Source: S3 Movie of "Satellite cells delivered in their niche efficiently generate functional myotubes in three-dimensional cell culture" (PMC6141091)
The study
The authors embed mouse or human muscle cells, or whole isolated mouse muscle fibres carrying their satellite cells (resident muscle stem cells), in 3D gels of collagen I, fibrin or PEG-fibrinogen, and compare how the cells behave in each material.

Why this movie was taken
It shows the collagen I gel in the isolated-fibre experiment. About 100 freshly isolated Soleus fibres from adult mice (8–12 weeks; strain of this sample not stated) were embedded in 100 µl of rat collagen I, set between two flexible silicone posts that mimic tendons. The gel was kept 10 days in proliferation medium, then 3 days in low-serum differentiation medium (label: "Prolif: 10 days / Diff: 3 days"). Single panel, light microscopy; no fluorescent marker is described, so colours report nothing specific. The movie opens with a title card. Any arrows or asterisks were added by the authors. Frame interval, playback speed and scale are not given.

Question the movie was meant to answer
What do the fibres and cells in the collagen gel look like at this stage, and is there any movement?

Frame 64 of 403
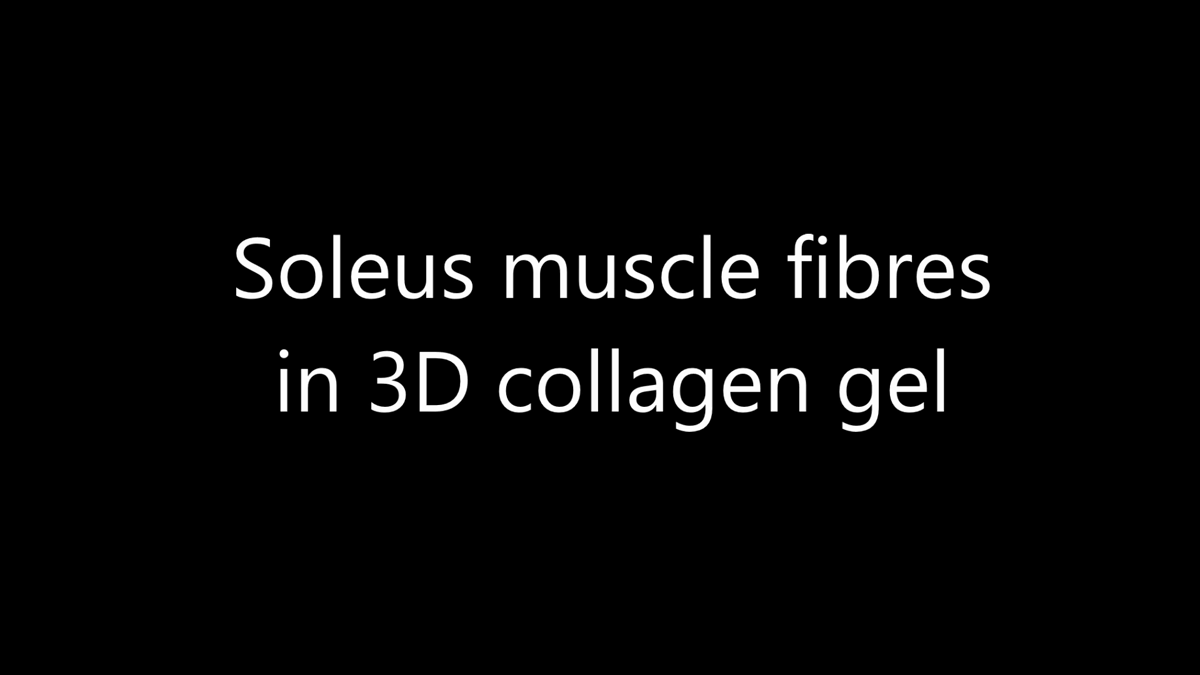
Each isolated Soleus fibre is a single, multinucleated contractile cell, with satellite cells held between its membrane and the surrounding basal lamina. In intact muscle these stem cells are mostly quiescent. Isolation and serum-rich medium typically activate them, so that they leave the fibre, divide as myoblasts and, once mitogens are withdrawn, exit the cell cycle and fuse into myotubes. Myotubes that assemble sarcomeres and couple membrane excitation to calcium release can twitch spontaneously in culture, while a parent fibre cut off from its nerve and tendon may survive, atrophy or hypercontract and die.

Collagen I is a fibrillar matrix that cells grip through integrins; fibroblast-like cells carried over with the fibres can also spread in it and pull it tight. The two flexible posts resist that pull, giving the gel a tension axis along which cells could align. After 10 days of proliferation and 3 of differentiation, the experiment asks whether this matrix has supported new muscle, and whether anything contracts.

The movie has so far shown only its title card, naming Soleus fibres in 3D collagen gel, so the survival of the fibres, the fate of their satellite cells and any movement are all still unknown.

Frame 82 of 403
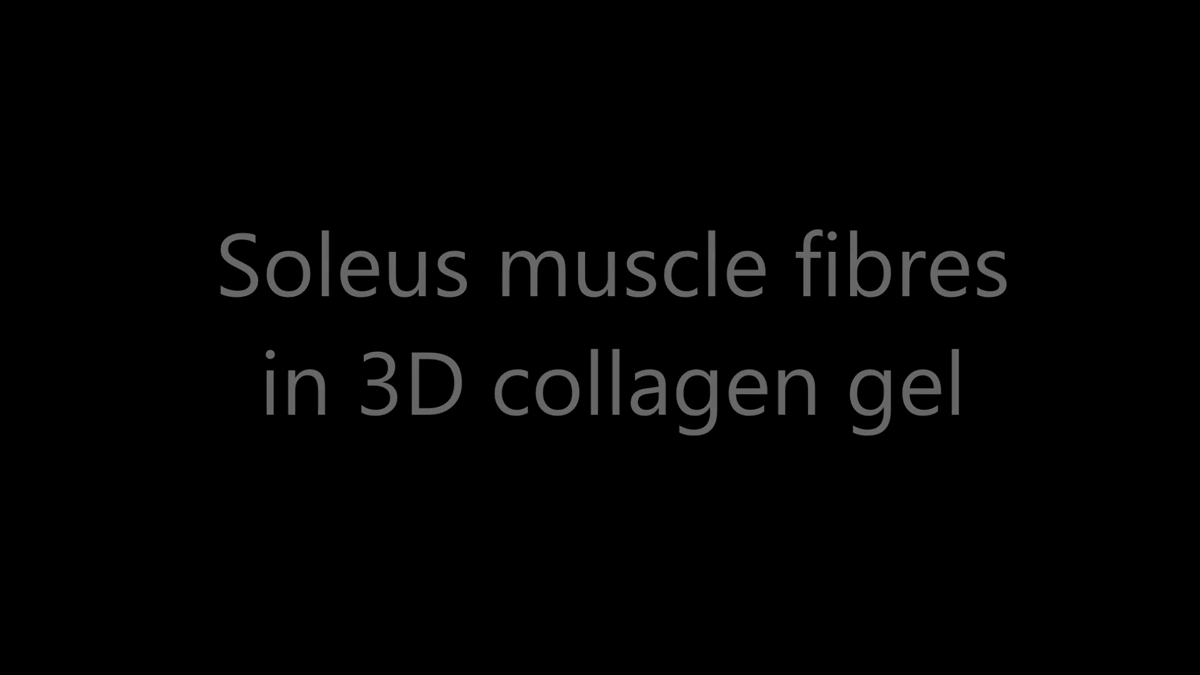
The fibres and their satellite cells are still out of view: only the title card fades over this interval, so it adds no evidence about survival, outgrowth, fusion or contraction in the collagen gel.

When the culture appears, movement will need sorting by its source. A myotube or surviving fibre that contracts through its own sarcomeres should shorten quickly and relax, as calcium is released from the sarcoplasmic reticulum and pumped back, usually within a second or so in mammalian muscle. Neighbouring cells may be tugged passively through the collagen. Migration or the slow pull of fibroblast-like cells would normally take minutes to hours, and drift would carry everything together. Stillness alone would not show that cells are dead or undifferentiated, since mature myotubes can stay quiet without stimulation.

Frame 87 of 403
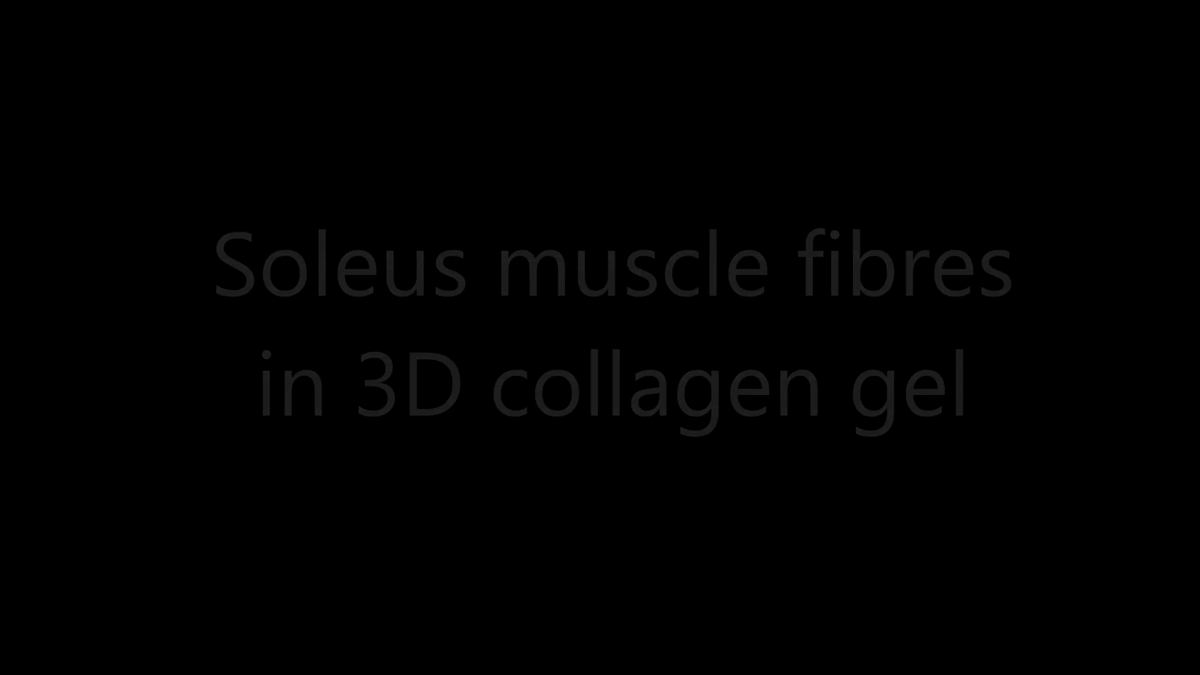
The fibres and their satellite cells are still not in view; the title card has only faded further, so nothing yet bears on survival, outgrowth, fusion or contraction in the collagen gel.

Once the culture appears, shape will help identify the cells before any movement does. A surviving Soleus fibre should remain a long, fairly straight cylinder, with cross-striations if its sarcomeres are still in register and the resolution allows. A hypercontracted fibre would be a short, dense, irregular rod, because uncontrolled calcium entry locks its myofibrils in shortening. New myotubes would usually be thinner and smooth-edged, while single spindle-shaped cells could be myoblasts or fibroblast-like cells, which unlabelled light microscopy cannot reliably separate.

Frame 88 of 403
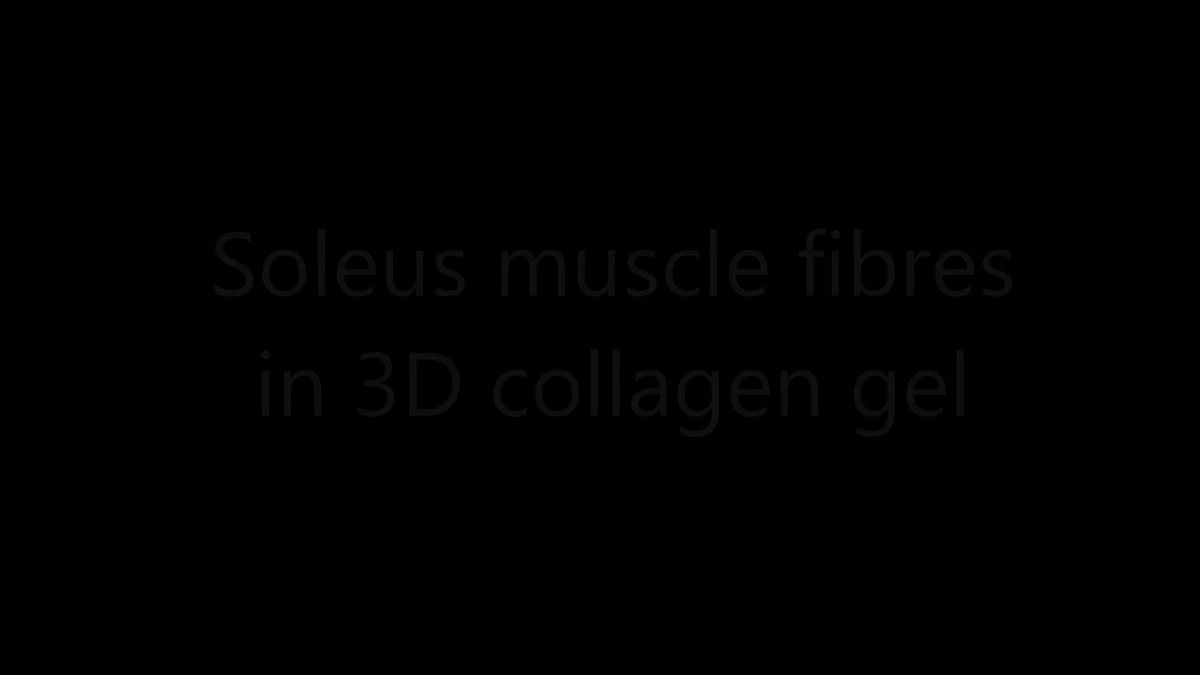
The fibres and their satellite cells remain unseen, since the title card has merely dimmed by one more step; this interval says nothing about survival, outgrowth, fusion or contraction in the collagen gel.

One thing to hold in mind for when the culture appears is that finding cells and finding muscle are separate results. Activated satellite cells can migrate and multiply in a matrix without fusing, because fusion requires myoblasts to leave the cell cycle, meet and align with one another. In a collagen gel that probably depends on how densely the progeny gather and how well they can move between the fibrils, and with only about 100 fibres supplying few stem cells each, sparse, separated cells would be a plausible outcome. Contraction would demand still more: assembled sarcomeres and working calcium release.

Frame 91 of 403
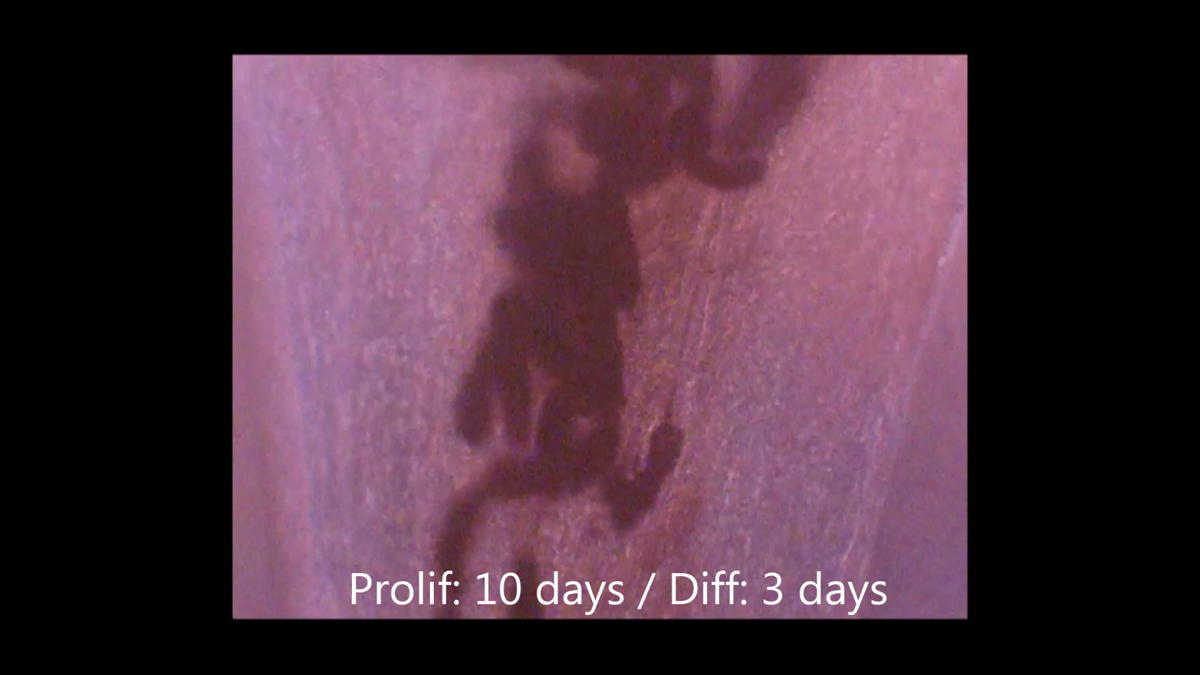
The embedded fibres have collected into a dense, tangled clump in the collagen, from which short, blunt-ended, bent rods project, instead of lying as separate straight cylinders. They are opaque in this unlabelled light, and no striations can be resolved. This shape fits fibres that hypercontracted and probably died, but overlapping fibres, incompletely separated bundles or live fibres buckled by a shrinking gel could look similar.

The gel's two edges slope toward each other, and fine streaks run along its length. Fibroblast-like or myogenic cells pulling on collagen through integrins, against the posts, would produce such narrowing and alignment, though without the starting shape compaction is only probable. A few thin, straight lines span the gel beside the clump; they could be taut collagen strands, elongated cells or thin myotubes. No clear network of myotubes is visible, although small cells may escape this magnification. This first view of the culture cannot yet show whether anything contracts.

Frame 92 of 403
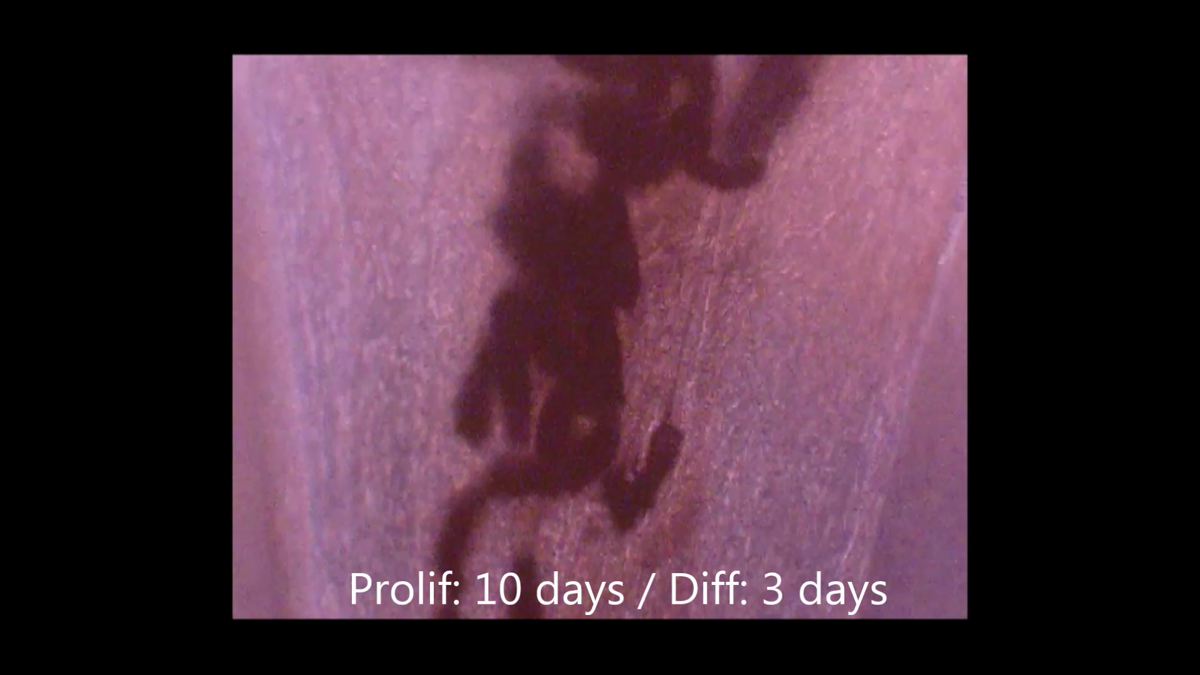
The fibre clump and the surrounding collagen hold still over this single-frame step: the blunt rods, the gaps between them and the gel edges keep their outlines. The clump looks darker only because the fade from the title card is finishing. One frame is too brief to rule out twitching, since a muscle cell could be between contractions.

The clearer view does show that the thin lines beside the clump run from the tip of one bent rod toward another part of the clump, roughly along the gel's length. Cells pulling on collagen from two anchored places are known to draw the fibrils between them into straight tracts, which migrating cells can then follow. That could be happening here, although thin myotubes bridging the two places would look much the same. If those lines are myotubes, a contraction should tug the rod tip where they end.

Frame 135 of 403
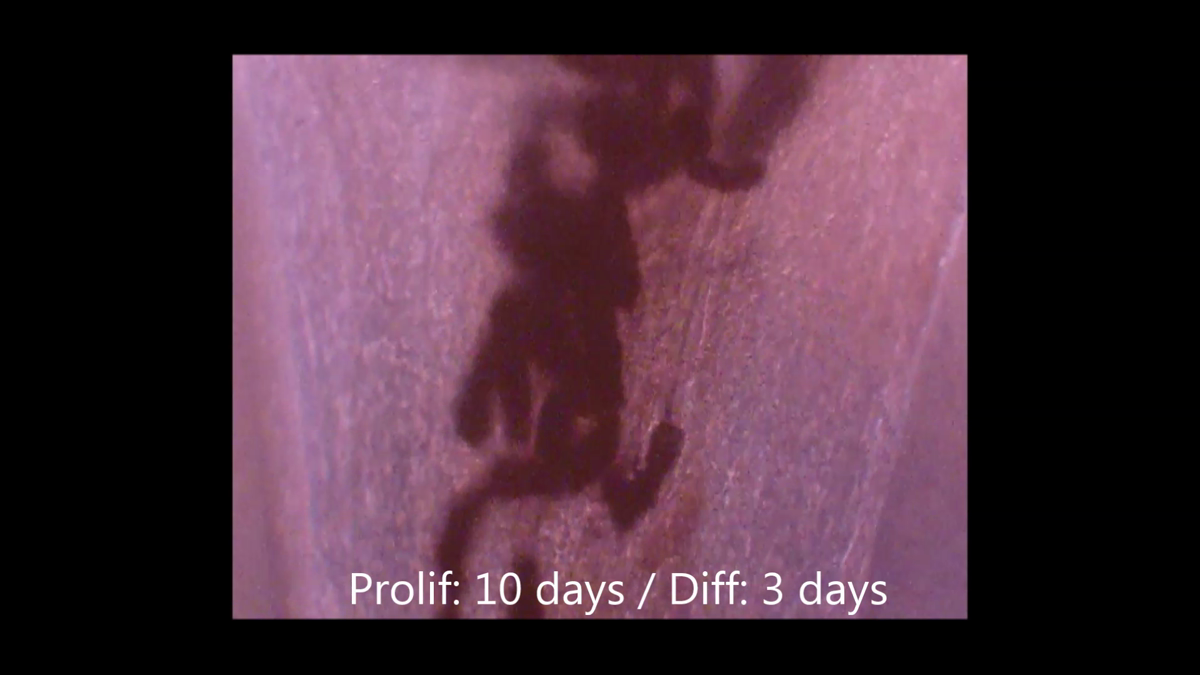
The thin lines beside the clump twitch. Around frame 125 the bent rod's tip and the blunt rod end at the upper clump are drawn toward each other along the lines, then let go, and a second pull is starting at the end of this stretch. The gap closes by only about 1%, easily missed by eye, but movement grades smoothly from one end of the lines to the other and weakens in the gel to their side, as expected if the shortening arises in or next to the lines.

The pull builds in two or three frames and is mostly over within six, about a fifth of a second if the movie plays at ordinary video speed. Non-muscle actomyosin pulls far more slowly, so at least one contractile muscle cell with sarcomeres and working calcium release most likely runs there. It is probably a thin myotube made by satellite-cell progeny, although a thinned surviving fibre could do the same. The opaque rods do not visibly shorten and are towed at their ends, which fits dead or hypercontracted fibres.

Earlier, around frame 104, much of the gel shifts a little without the lines shortening. A jolt to the dish or a contraction out of view could each cause that.

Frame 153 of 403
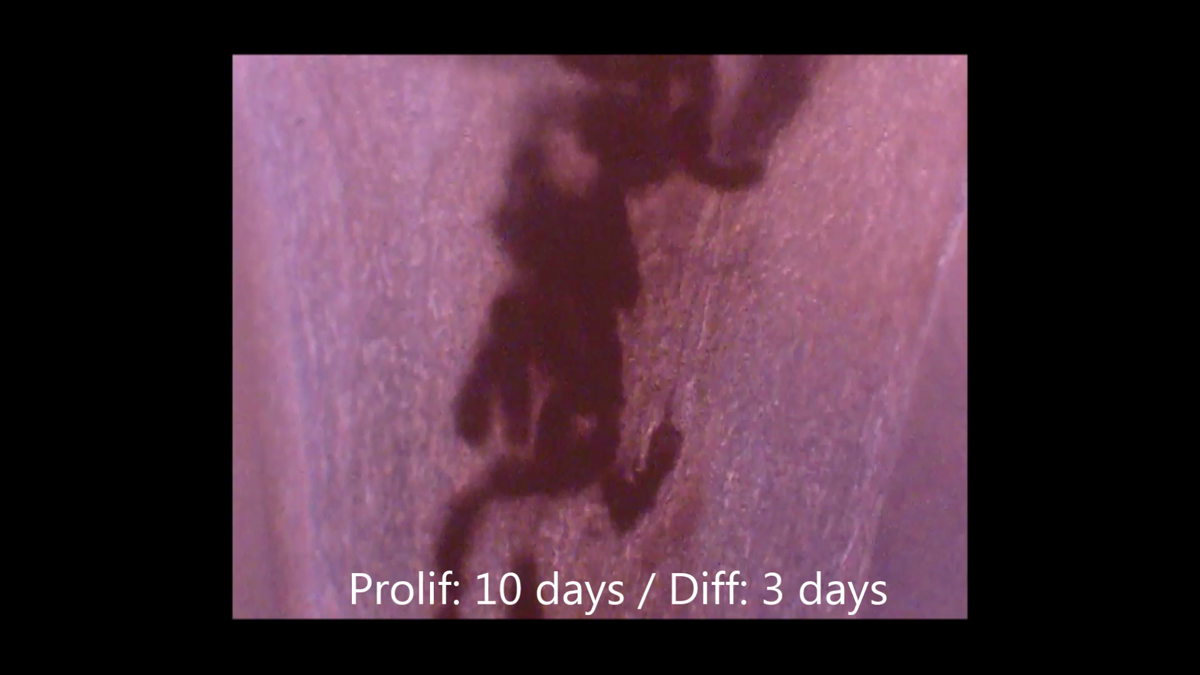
The muscle cell or cells in the thin lines twitch three times in quick succession, near frames 137, 144 and 149. Each time the bent rod's tip and the upper rod end are pulled together and released, and the third pull is smaller and starts before the second has fully relaxed. The opaque rods keep their bends and are only carried along, so the force does not appear to come from them.

No stimulation is described, so these are probably spontaneous. Cultured myotubes can fire without a nerve when their resting membrane potential sits close to threshold, each action potential releasing calcium from the sarcoplasmic reticulum. The weaker third twitch could mean that less calcium was released so soon after the last, that fewer cells took part, or that the ends had not yet sprung back; the movie cannot tell which. The elastic return between twitches shows that the compacted collagen and the stiff rods act as a load that re-lengthens the cell.

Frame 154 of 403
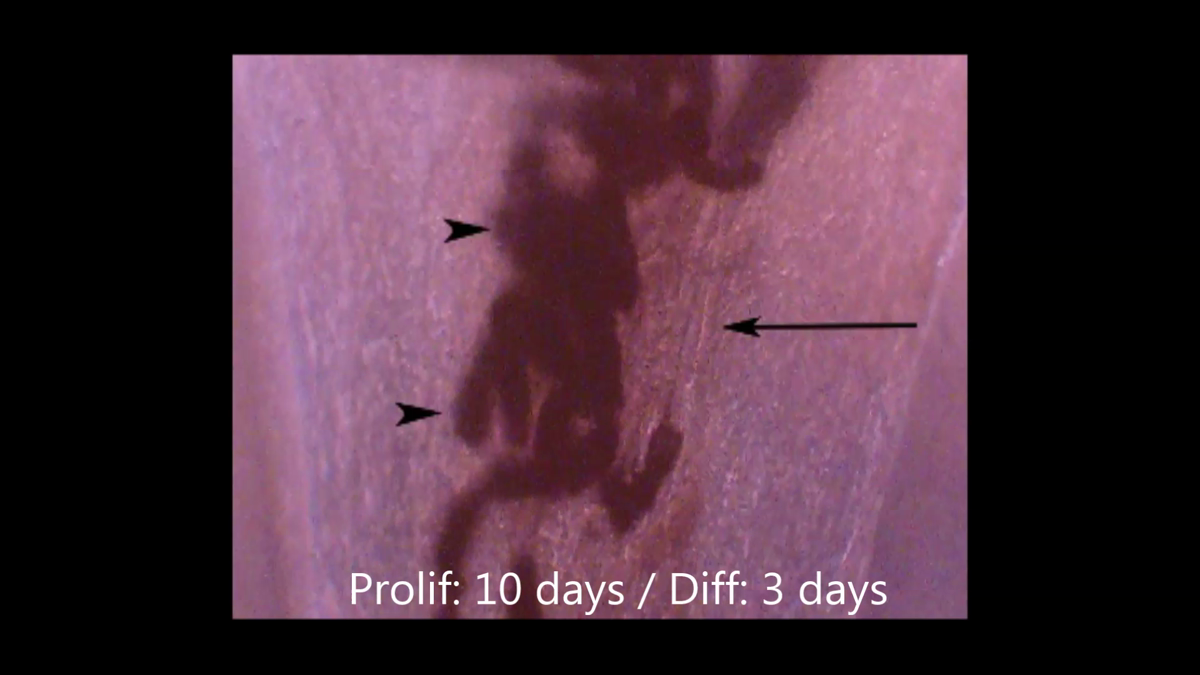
The cells in the thin lines are between twitches over this single-frame step, and the gap they span does not close. What is new is the authors' marking: two arrowheads touch the edge of the opaque clump, one at its main mass and one at a blunt rod, while a long arrow points to the thin lines beside it. They evidently treat these as two different components of the culture.

The arrowheads probably mark the original Soleus fibres, now clumped and bent, and towed without visibly shortening. The long arrow falls on the lines along which the twitches pull. That rules out bare collagen strands as the whole explanation, and it fits thin myotubes formed from satellite-cell progeny. Unfused myoblasts, fibroblast-like cells and taut collagen may still lie alongside them, since no nuclei or striations can be resolved.

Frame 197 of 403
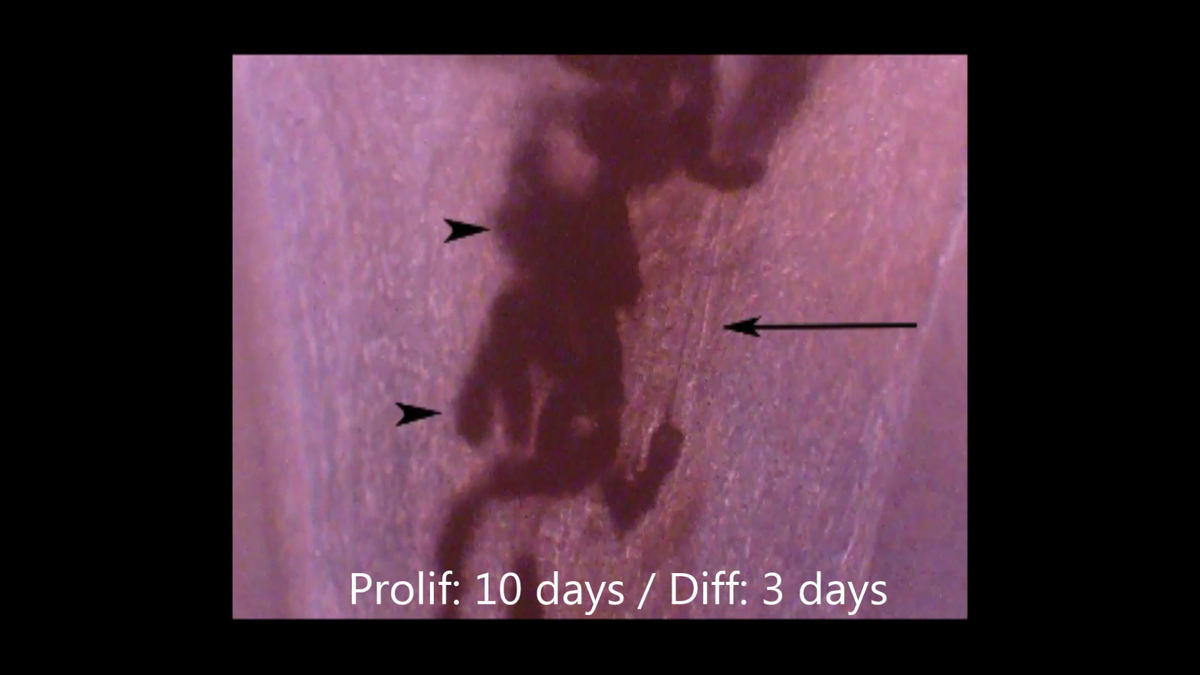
The arrowed lines twitch twice more, near frames 158 and 169, and then fall quiet for the rest of this stretch. The two rod ends they join are drawn together by the same small amount as before, about 1% of the gap, and return.

That similarity from twitch to twitch suggests that the same cell or group of cells fires as a unit. The uneven spacing, with twitches in a cluster and then a pause longer than any gap within it, is more like spontaneous activity than regular pacing. Such pauses could come from inactivated sodium channels, slow refilling of calcium stores or drift in membrane potential, none of which the movie reports. The blunt rods stay rigid throughout: parent fibres that were alive and excitable might be expected to join in, so their passivity favours death or hypercontracture without proving it.

